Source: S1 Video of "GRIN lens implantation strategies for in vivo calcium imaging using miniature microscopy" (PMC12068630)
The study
A surgical protocol for implanting gradient-index (GRIN) relay lenses in the mouse brain, so that a miniature head-mounted one-photon microscope (UCLA Miniscope) can record calcium signals from deep regions in behaving animals. It covers several lens sizes and brain regions, with or without aspiration of the overlying tissue.

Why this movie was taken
It is the raw example recording for the nucleus accumbens (NAc, ventral striatum), one of several regions shown. It was recorded with a Miniscope V4 through a relay lens 0.6 mm in diameter and 7.3 mm long. Mice were 6 to 8 weeks old at surgery; recording followed about three weeks of recovery. Single greyscale panel: brightness is fluorescence of a genetically encoded calcium indicator (GCaMP type; exact variant, virus and mouse line are not given in the main text), brighter when calcium rises. This is raw video, before motion correction and cell extraction. Frame rate, scale and the animal's behaviour during this clip are not stated; there is no printed clock.

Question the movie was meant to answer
What does raw calcium imaging through a thin lens in the NAc look like, and can activity of individual cells be seen?

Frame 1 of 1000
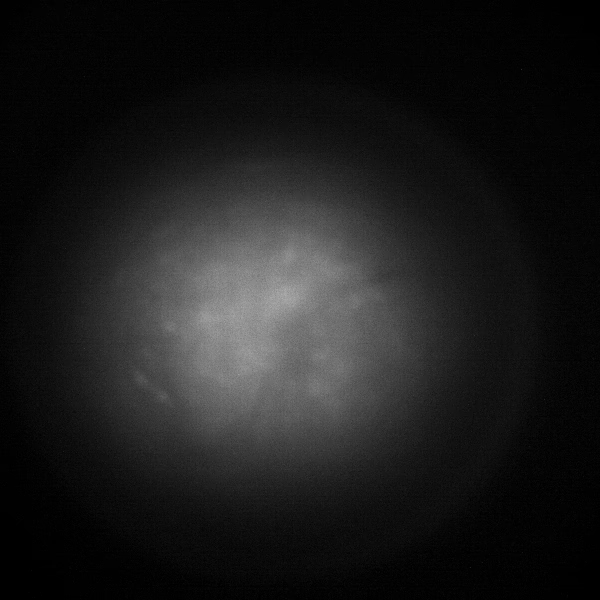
The nucleus accumbens at the lens tip is a ventral striatal circuit that helps turn motivation into action. From other work, about 95% of its neurons are GABAergic spiny projection neurons. Inward-rectifier potassium channels hold them well below threshold, so they fire sparsely, when glutamate inputs from prefrontal cortex, hippocampus, amygdala and thalamus converge; midbrain dopamine adjusts their response. Spikes open voltage-gated calcium channels, and the indicator brightens as it binds the entering calcium, then dims over a fraction of a second to seconds as pumps and buffers clear it. The recording asks whether such transients can be resolved in single cells.

In this frame the tissue gives mostly a diffuse glow, probably summed from dendrites, axons and cells above and below focus, since one-photon light excites them all. A few soft, roughly soma-sized spots rise out of it, including a pair at the edge of the glow and a broader patch near its centre; these are probably labelled cell bodies, or several overlapping. The dark oblique band between brighter areas is probably a blood vessel, where haemoglobin absorbs light, though sparse labelling could look similar. One frame cannot separate active cells from those with strong expression at resting calcium; only change over time can.

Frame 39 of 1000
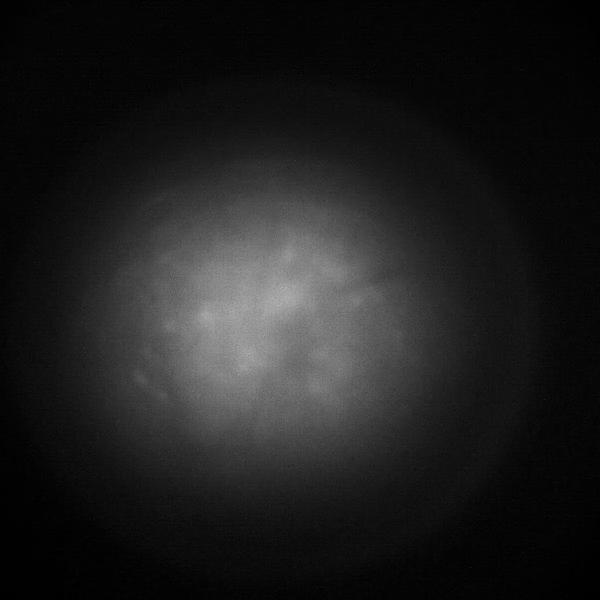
Individual sites in the accumbens now change independently, which fits sparse, asynchronous firing of its neurons. The patch below the glow's centre, on the near side of the dark band, gains a compact bright core by about frame 14, peaks near 20, stays raised through frame 33 and is weaker now. A small spot farther toward the side of the edge pair stays nearly steady until frame 33, then sharpens and brightens, probably the start of a calcium transient in one cell. Meanwhile the inner member of the edge pair fades gradually while its partner holds steady, as expected if it was already active at the start and is now clearing calcium.

The central patch brightens modestly to about frame 25-30 and has begun to fall by 39, so it probably holds at least one active cell on top of its resting fluorescence. A small cell beyond it, beside the upper stretch of the dark band, peaks near frame 19 and then dims.

Because neighbours go opposite ways while steady spots and the dark band keep their contrast, a change in excitation light or a uniform focus shift is unlikely.

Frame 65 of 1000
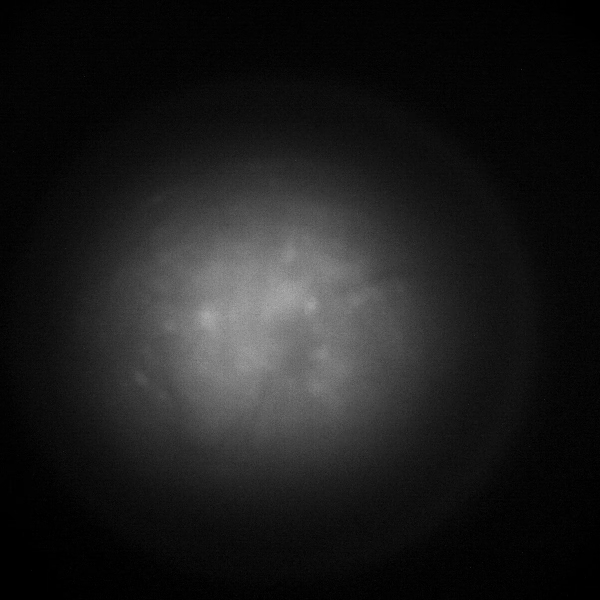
A second accumbens neuron has probably become active while the first continues its calcium rise, so activity is passing through separate cells at staggered times. At the edge of the central patch, next to the dark band, a compact soma-sized spot is barely visible at frame 39, emerges around frames 43-51 and is sharp and near its peak by frame 65. The cell toward the edge pair, which began brightening earlier, is still climbing at 65, only more slowly than before.

Both climb over many frames rather than flashing, as expected if calcium from repeated spikes adds up faster than pumps clear it, probably during sustained excitatory input. A weaker, elongated signal just across the band from the second cell rises with it from about frame 53; it could be one of its dendrites or another cell.

The patch on the near side of the band instead loses its bright core, and the central patch and the small cell beyond it also dim, consistent with calcium returning toward baseline. Inhibition between spiny neurons could contribute, but this timing cannot show it. Steady spots such as the outer edge spot keep their contrast, so a focus shift explains this staggered, local sequence poorly.

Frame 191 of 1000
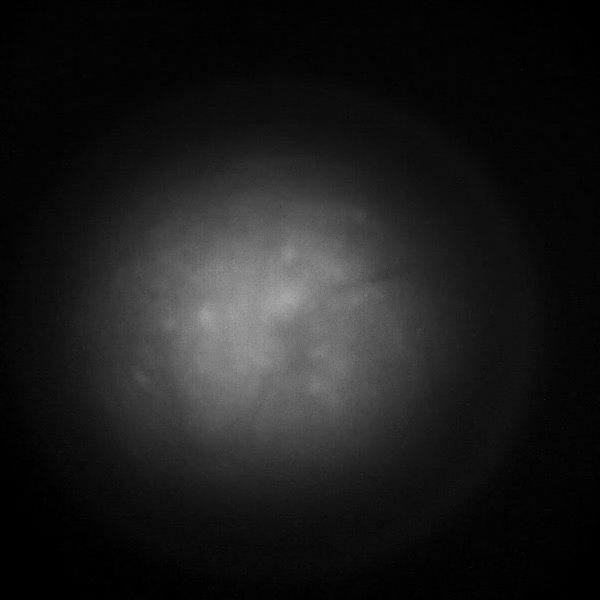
The two active accumbens neurons shut down in turn while a new set of cells takes over. The neuron beside the dark band dims first, down to about half by frame 100 and close to background by about 150. The cell toward the edge pair keeps climbing to about frames 115-121, then fades but remains visible at 191. The long rise probably reflects continued spiking that holds calcium up; once spiking stops, pumps and buffers win. Differences in indicator level could also contribute.

At frames 135-143 about six cells begin brightening almost together: one beside the upper stretch of the dark band, one just across that band, two farther toward the border, a weak one beyond the band's lower stretch, and one between the central patch and the far border. Most peak near 145-157; the outermost peaks near 173. Each rises quickly and decays slowly while the steady spots stay unchanged, which favours calcium transients over refocusing. Shared excitatory input could time such a group, although this bunching is only slightly tighter than independent cells would produce.

The central patch stays low until about frame 160, then gains a bright, compact core by 191, so it probably contains at least one cell that is now active.

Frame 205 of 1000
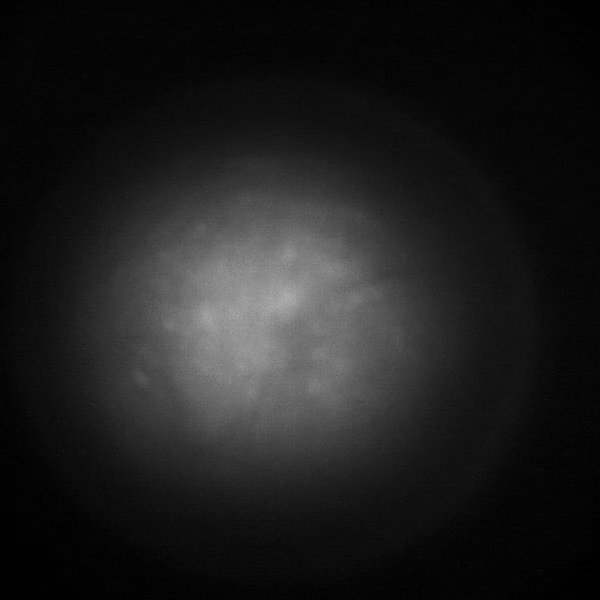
Most accumbens cells stay in the same state over this short interval, with the central patch holding its compact bright core throughout. Calcium there is still creeping upward, so the cell or cells inside probably keep spiking, although slow indicator decay could also help hold the signal for so few frames.

The cell toward the edge pair is slightly softer and dimmer, continuing its slow clearance. The cells on the far and outer side of the central patch that fired near frame 140 dim as well, consistent with calcium falling toward baseline.

Two sites begin to rise almost together. On the far side of the tissue, near the outer part of the glow, a soma-sized spot absent at frame 191 is visible from about frame 199 and reaches nearly half of a clear signal by 205. At the lower border of the glow's centre, beside the dark band, a second small site starts at about the same time. They are probably neurons beginning calcium transients. Nearby steady spots do not change, so a slight focus or tissue shift is a weaker explanation; a continued rise would favour activity.

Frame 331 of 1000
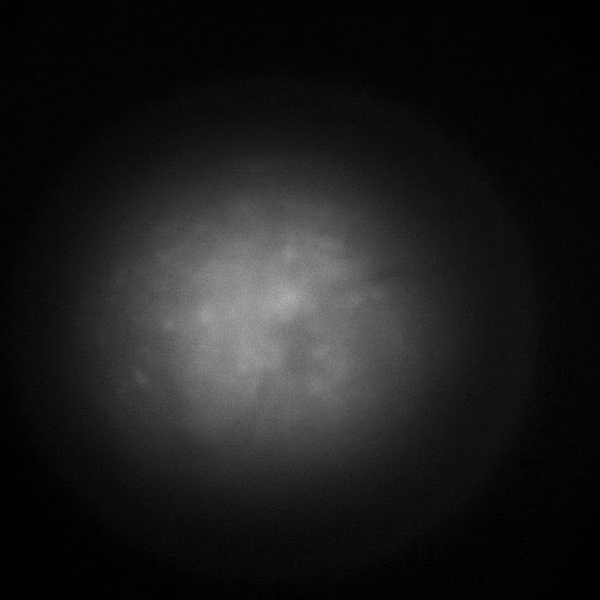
The far-side spot flagged earlier now behaves like a neuron completing one calcium transient. It strengthens into a clear soma-sized signal by about frame 227, is already weaker at 247, then decays slowly to roughly a quarter of its peak by 331. This rise and slower fall favours a spike burst followed by calcium clearance over the focus shift considered before. The small site at the lower border of the glow's centre, beside the dark band, peaks near 221 and fades in parallel. Shared input could explain the overlap, but two events cannot establish it.

A strong new transient follows on the far side of the central patch, where a soma-sized spot rises from about frame 285, peaks near 315 and is clearing by 331.

The central patch loses its compact core by about 226, stays broad and softer through about 305, then regains a bright core at 331, so its cell probably paused and resumed firing. From about 319-327 a handful of other sites rise with it, including two patches close to the band on its near side. Their brightening also makes the band's border look sharper at 331, so no focus change is needed to explain it. Several other spots persist with little change, probably from strong indicator expression or raised resting calcium.

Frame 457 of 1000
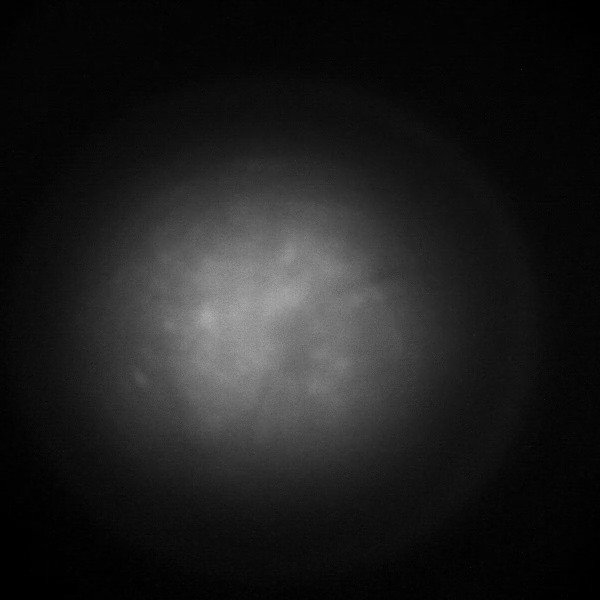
The accumbens neuron toward the edge pair has probably entered a second bout of firing, so the same cell is recruited repeatedly. It stays soft through about frame 373, brightens by 394, forms a strong soma-sized core peaking near 425, and is slightly weaker at 457. Renewed excitatory input probably drove spikes that let calcium build up again, with clearance now beginning to win.

Other cells follow different schedules. Near the far border of the glow, a small spot peaks at about 353 and then decays over tens of frames, to about half by 390, as expected after one burst. Around frames 397-403 at least three more cells begin: one on the far side of the central patch, peaking near 421, one across the dark band near the outer glow, peaking near 417, and one beyond the band's lower stretch, peaking near 429 in a place that also rose weakly near 143. The central patch meanwhile loses its compact core, consistent with its own calcium falling.

These opposing changes, with the steady spots holding their contrast, argue against a field-wide cause or defocus. Whether one cell suppresses another cannot be told from this timing.

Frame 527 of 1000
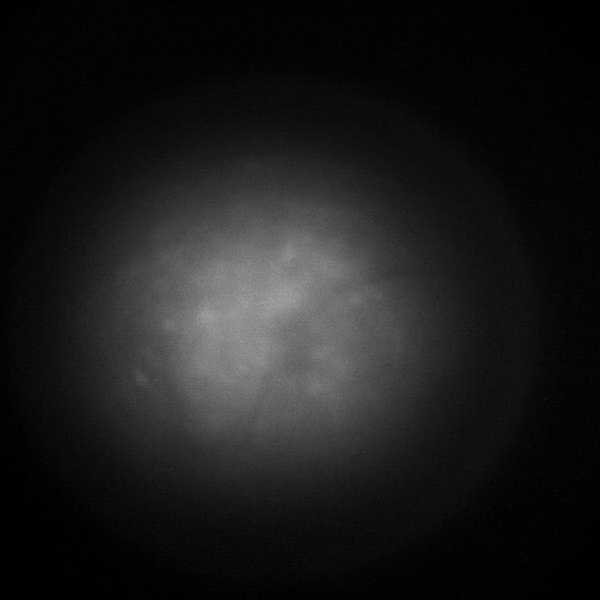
The accumbens neurons in view pass through one last pair of transients and then mostly fall quiet. Between the central patch and the far border, a soma-sized spot rises from about frame 469, peaks near 491 and fades, and a site near the outer border on that side of the glow follows almost the same course. Shared input is possible, but two cells cannot show it. The cell between them, in contrast, stays dim, so the change is local.

The cell toward the edge pair loses its compact core gradually and is a soft, weak spot by frame 527. This slow tail probably reflects pumps and buffers working against a few remaining spikes, or simply slow indicator decay; without a frame rate the two cannot be separated. The spot beyond the lower stretch of the dark band returns to baseline, while the patch just beside it stays steady, perhaps on resting fluorescence.

The outer edge spot hardly changes and the dark band keeps its contrast, so defocus does not explain the fading. The central patch stays broad and rises only slightly near the end. By 527 almost every site is below half its own maximum, a lull that fits spiny neurons resting between bouts of convergent excitation.

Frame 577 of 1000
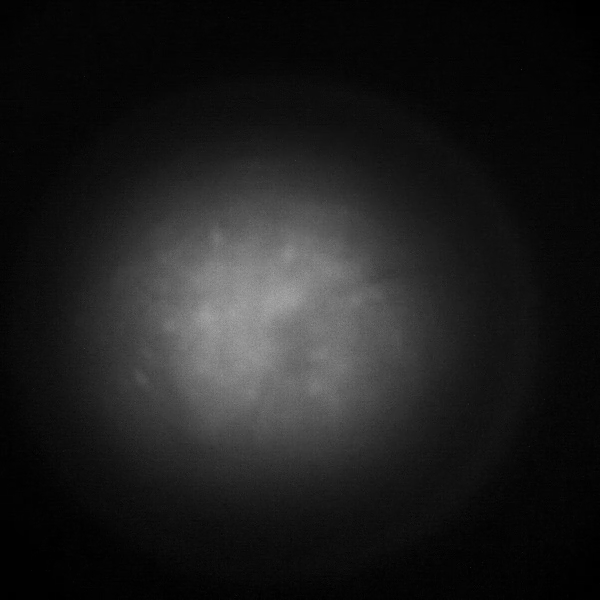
The lull is ending at a few sites: one accumbens neuron probably begins a new calcium transient while most others stay near rest. Close to the far border of the glow, a small soma-sized spot is absent through about frame 551, just detectable around 557, clear by 569 and near its peak at 577. That fits a few spikes opening calcium channels after the cell receives enough excitatory input.

A fainter site at the lower border of the glow's centre, beside the dark band, starts slightly earlier, near 550, and peaks at about 569. It lies exactly where a signal rose near frame 221, so the same cell or process is probably active again. The far-border spot is not the far-side cell that accompanied it then: it sits more than a soma width away, and that earlier cell stays at baseline now. A fixed partnership between the two sites is therefore not supported.

The cell toward the edge pair stays soft and weak, and the central patch remains broad, so the excitation is not general. Steady spots keep their contrast, so a focal shift is unlikely to have produced these rises.

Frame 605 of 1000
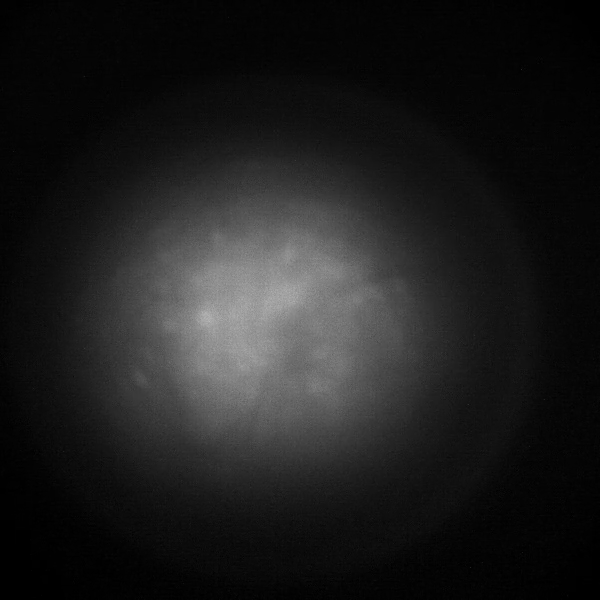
The accumbens neuron toward the edge pair has probably begun a third bout of firing, while the far-border cell that ended the lull has passed its peak. The recruited cell changes little until about frame 589, then gains a compact core by 597 and is clearly brighter at 600-605. Calcium is therefore building up again in the same soma, probably because excitatory inputs have once more lifted it to spike threshold. Its repeated recruitment after quiet gaps suggests recurring input rather than calcium that simply stays high.

The far-border spot weakens from about frame 579 but keeps more than half of its rise at 605, so its spiking has probably stopped while calcium and the indicator clear slowly. Between them in time, a cell beside the upper stretch of the dark band fires a short transient, rising at 579 and peaking near 589; the same place was active near 153. The faint site at the lower border of the glow's centre also declines slowly, as expected after its own burst.

The outer edge spot and the broad central patch change little, so the new rises are local, not a field-wide brightening.

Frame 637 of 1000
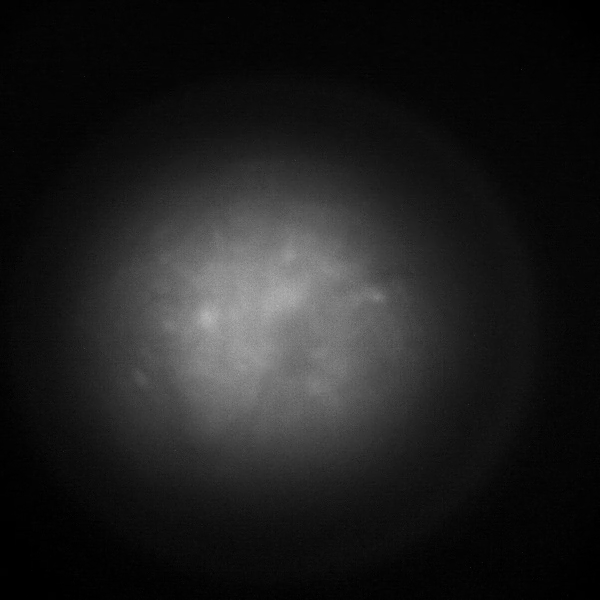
A second accumbens neuron has probably joined the cell toward the edge pair, so two widely separated cells now hold raised calcium at once. Across the dark band from the central patch, near the outer part of the glow, a small core appears from about frame 617 at the outer end of a faint elongated signal, in the place that was briefly active near 417, and is compact and bright by 637. Its steady rise suggests continuing spikes that bring in calcium faster than it is cleared. The fainter tail does not brighten with the core, so it is more likely a neighbouring cell at rest than a proximal dendrite of the active one.

The cell toward the edge pair keeps brightening, so its third bout continues. Shared input could explain the overlap, but the staggered onsets give no proof of it.

The far-border cell and the cell beside the band's upper stretch both dim, consistent with calcium clearing after their earlier bursts. The patches beyond the lower stretch of the band and the central patch stay nearly steady, so the new rise is local.

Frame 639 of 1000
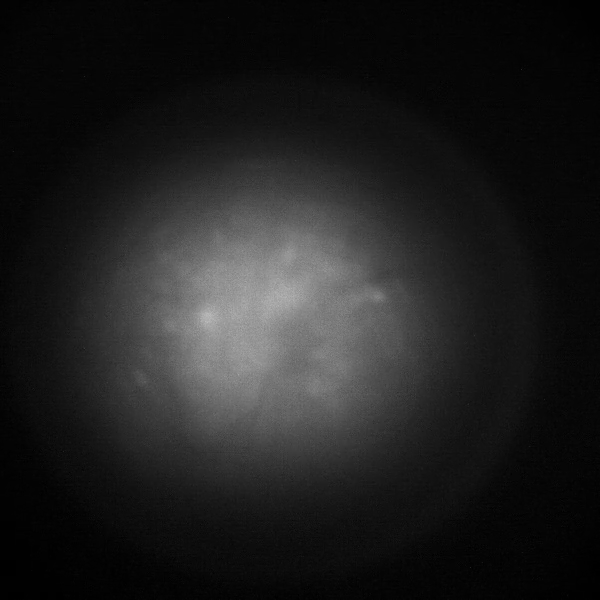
The accumbens neurons hold the same activity state across these two frames: the cell toward the edge pair and the cell across the dark band both keep raised calcium, and no new cell joins. This is expected, because the indicator releases calcium slowly compared with so short a step, so the signal would stay high whether or not either cell fired again.

The outer cell's core is as bright as at 637, within the noise, so its transient has not begun to clear. Its fainter tail remains without following the core, which still fits a separate neighbour better than a dendrite filling with calcium. The central patch, the outer edge spot and the weak patches beyond the lower stretch of the band are essentially unchanged.

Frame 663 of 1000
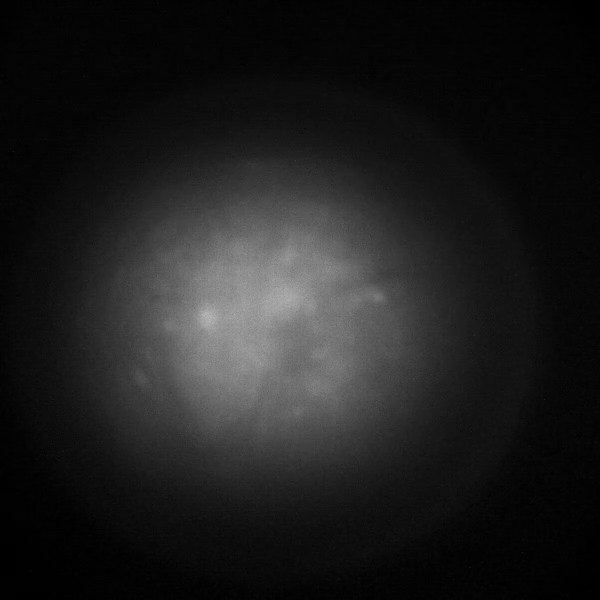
A third accumbens neuron joins the active set as the outer cell across the dark band starts to clear its calcium. At the edge of the central patch, beside the band, a small spot is at baseline at frame 639, rises from about 643 and peaks near 659. It lies within a small fraction of a soma width of the cell active near frame 65, so the same neuron is probably firing again after a long, mostly quiet interval.

The outer cell reaches its peak near 647 and then weakens, as expected if its spiking has slowed and pumps are gaining on calcium entry. Its fainter inner tail persists unchanged, which points to a separate neighbouring cell. The cell toward the edge pair is still creeping upward, so its third bout continues.

Several weaker sites start within about ten frames of 641, including the central patch, a spot toward the far border and one at the lower border of the glow's centre. Shared input may contribute, but the bunching is near the limit of chance, and the diffuse glow is also at a local peak then, so light from out-of-focus tissue could add to it. The glow is slightly dimmer by 663, while these sites remain raised.

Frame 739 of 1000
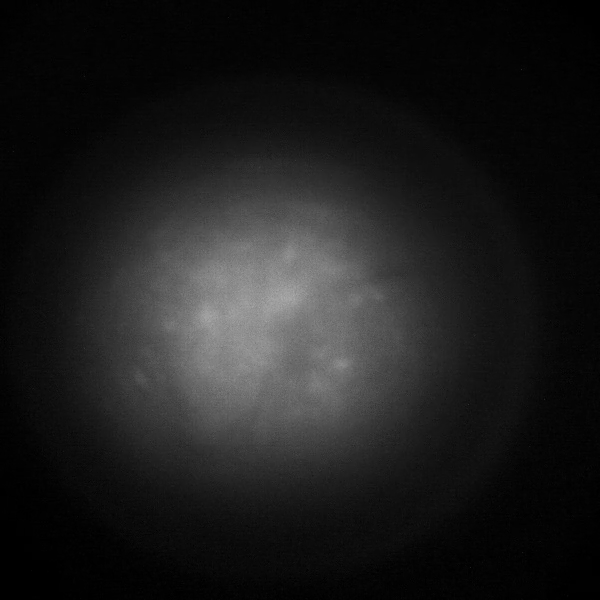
Activity passes to a new set of accumbens neurons as the earlier cells clear their calcium. Beyond the lower stretch of the dark band, a soma-sized spot near baseline through frame 701 emerges by about 707-714, peaks near 731 and is still bright at 739, probably because new spikes are opening calcium channels there. It is the place that was active near 429. The site just inward of it has its own transient, rising from about 667 and peaking near 683, so neighbouring cells are active in sequence rather than together.

The cell toward the edge pair peaks near 667 and then loses its bright core steadily, ending its third bout with another slow tail, and the outer cell across the band fades gradually. The small spot at the glow's lower border peaks at about 685 and decays slowly, which favours a transient.

The spot beside the central patch is already down by half near 675 and keeps fading, as expected after its short burst. A spot just across the band from it fires briefly, peaking near 683, and the central patch itself is raised at about 677 before dimming. The small spot on that patch's far side stays nearly steady, perhaps on resting fluorescence.

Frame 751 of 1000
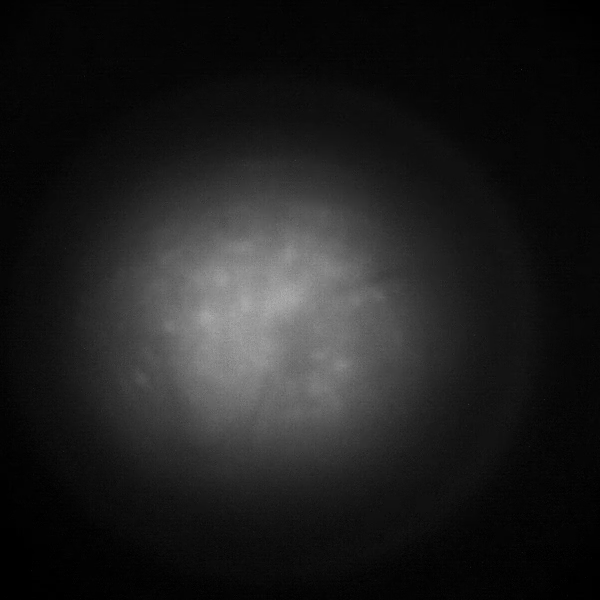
Several accumbens neurons between the central patch and the far border brighten in quick succession, while the cell beyond the lower stretch of the dark band clears its calcium. One near the far border was already slightly raised at 739, another, nearer the cell toward the edge pair, climbs from about 737 onward, and a third, beside the central patch, starts only near 749 and is still faint at 751. These onsets are staggered by ten or more frames, so the cells are recruited close together but not in step. Overlapping glutamate input could do this, perhaps with dopamine making the cells easier to excite, but cells firing independently could bunch this tightly by chance.

The cell beyond the band dims steadily from its peak and keeps about half of its rise, as expected if spiking stopped soon after. Its inward neighbours stay weakly visible, and the cell toward the edge pair finishes its slow tail.

The overall glow rises by only a few percent and the outer edge spot does not brighten, so stronger excitation light or a focus shift is an unlikely cause of these local rises.

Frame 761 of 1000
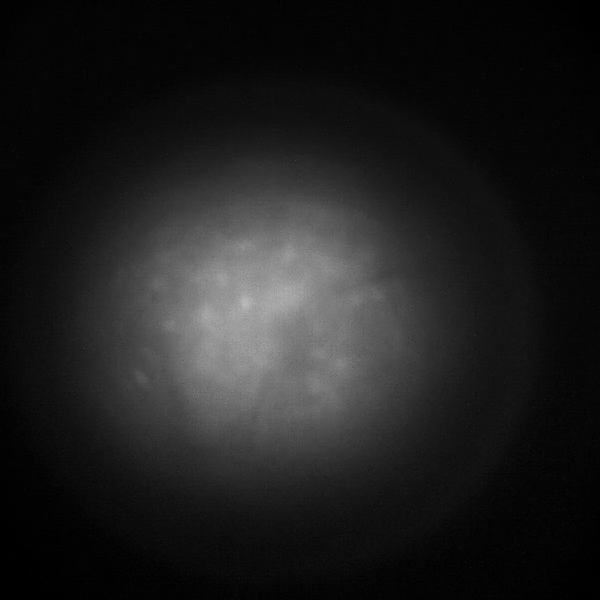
One accumbens neuron now takes the lead in activity: calcium climbs quickly in the cell between the central patch and the cell toward the edge pair. Its spot is faint at frame 751, reaches half its height by 757, is compact and bright at 761 and is still rising. This fast, unbroken rise probably reflects a burst of spikes that brings calcium in faster than pumps remove it.

Its neighbour toward the far border, which started earlier, crests at about 757 and is just beginning to level off. The two therefore overlap with a delay of some ten frames rather than opposing each other, and nothing here shows inhibition between them.

Other cells near the far and outer borders keep rising, some with onsets only around 753-761, so recruitment is spreading one cell at a time. The diffuse glow gains a few percent as well, perhaps because neuropil and out-of-focus cells are active too. The steady spots do not follow, which argues against refocusing. Beyond the band, the earlier cell keeps fading slowly.

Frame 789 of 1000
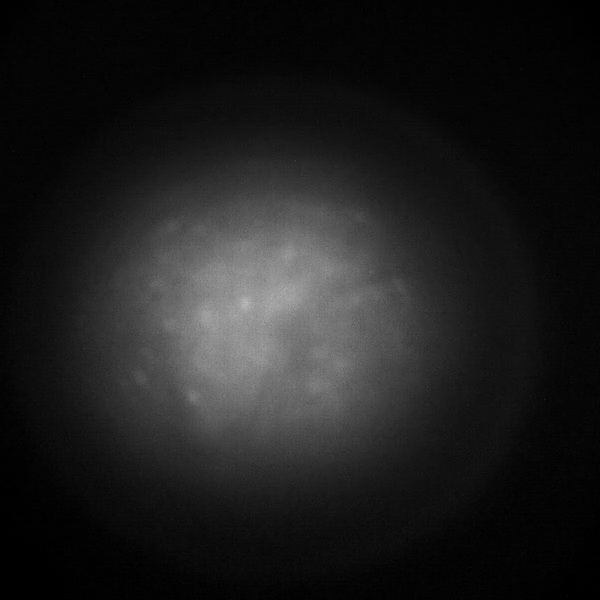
A neuron new to this recording begins firing in the lower glow, just inward of the edge pair. It is at baseline until about frame 763, detectable by 771-775, then sharp from 780 to 789. It sits more than two soma widths inward of the pair's inner member, which faded early and stays dark now, so this is a different cell rather than that one returning. Calcium is probably building up over several spikes driven by excitatory input.

The lead cell beside the central patch keeps climbing to about 775, then dims gradually, so clearance is overtaking calcium entry. Its neighbour toward the far border falls through the same interval, as expected after a short transient.

Several spots along the far and outer borders of the glow also rise between about 757 and 793. At least two lie where cells were active before, near frames 173 and 229, and they rise quickly and then decay or peak at different times. Steady spots such as the outer edge spot do not change, so these are probably more calcium transients and not refocusing of the lens's curved field. The overlap could reflect shared input, but bunching of this size can arise by chance.

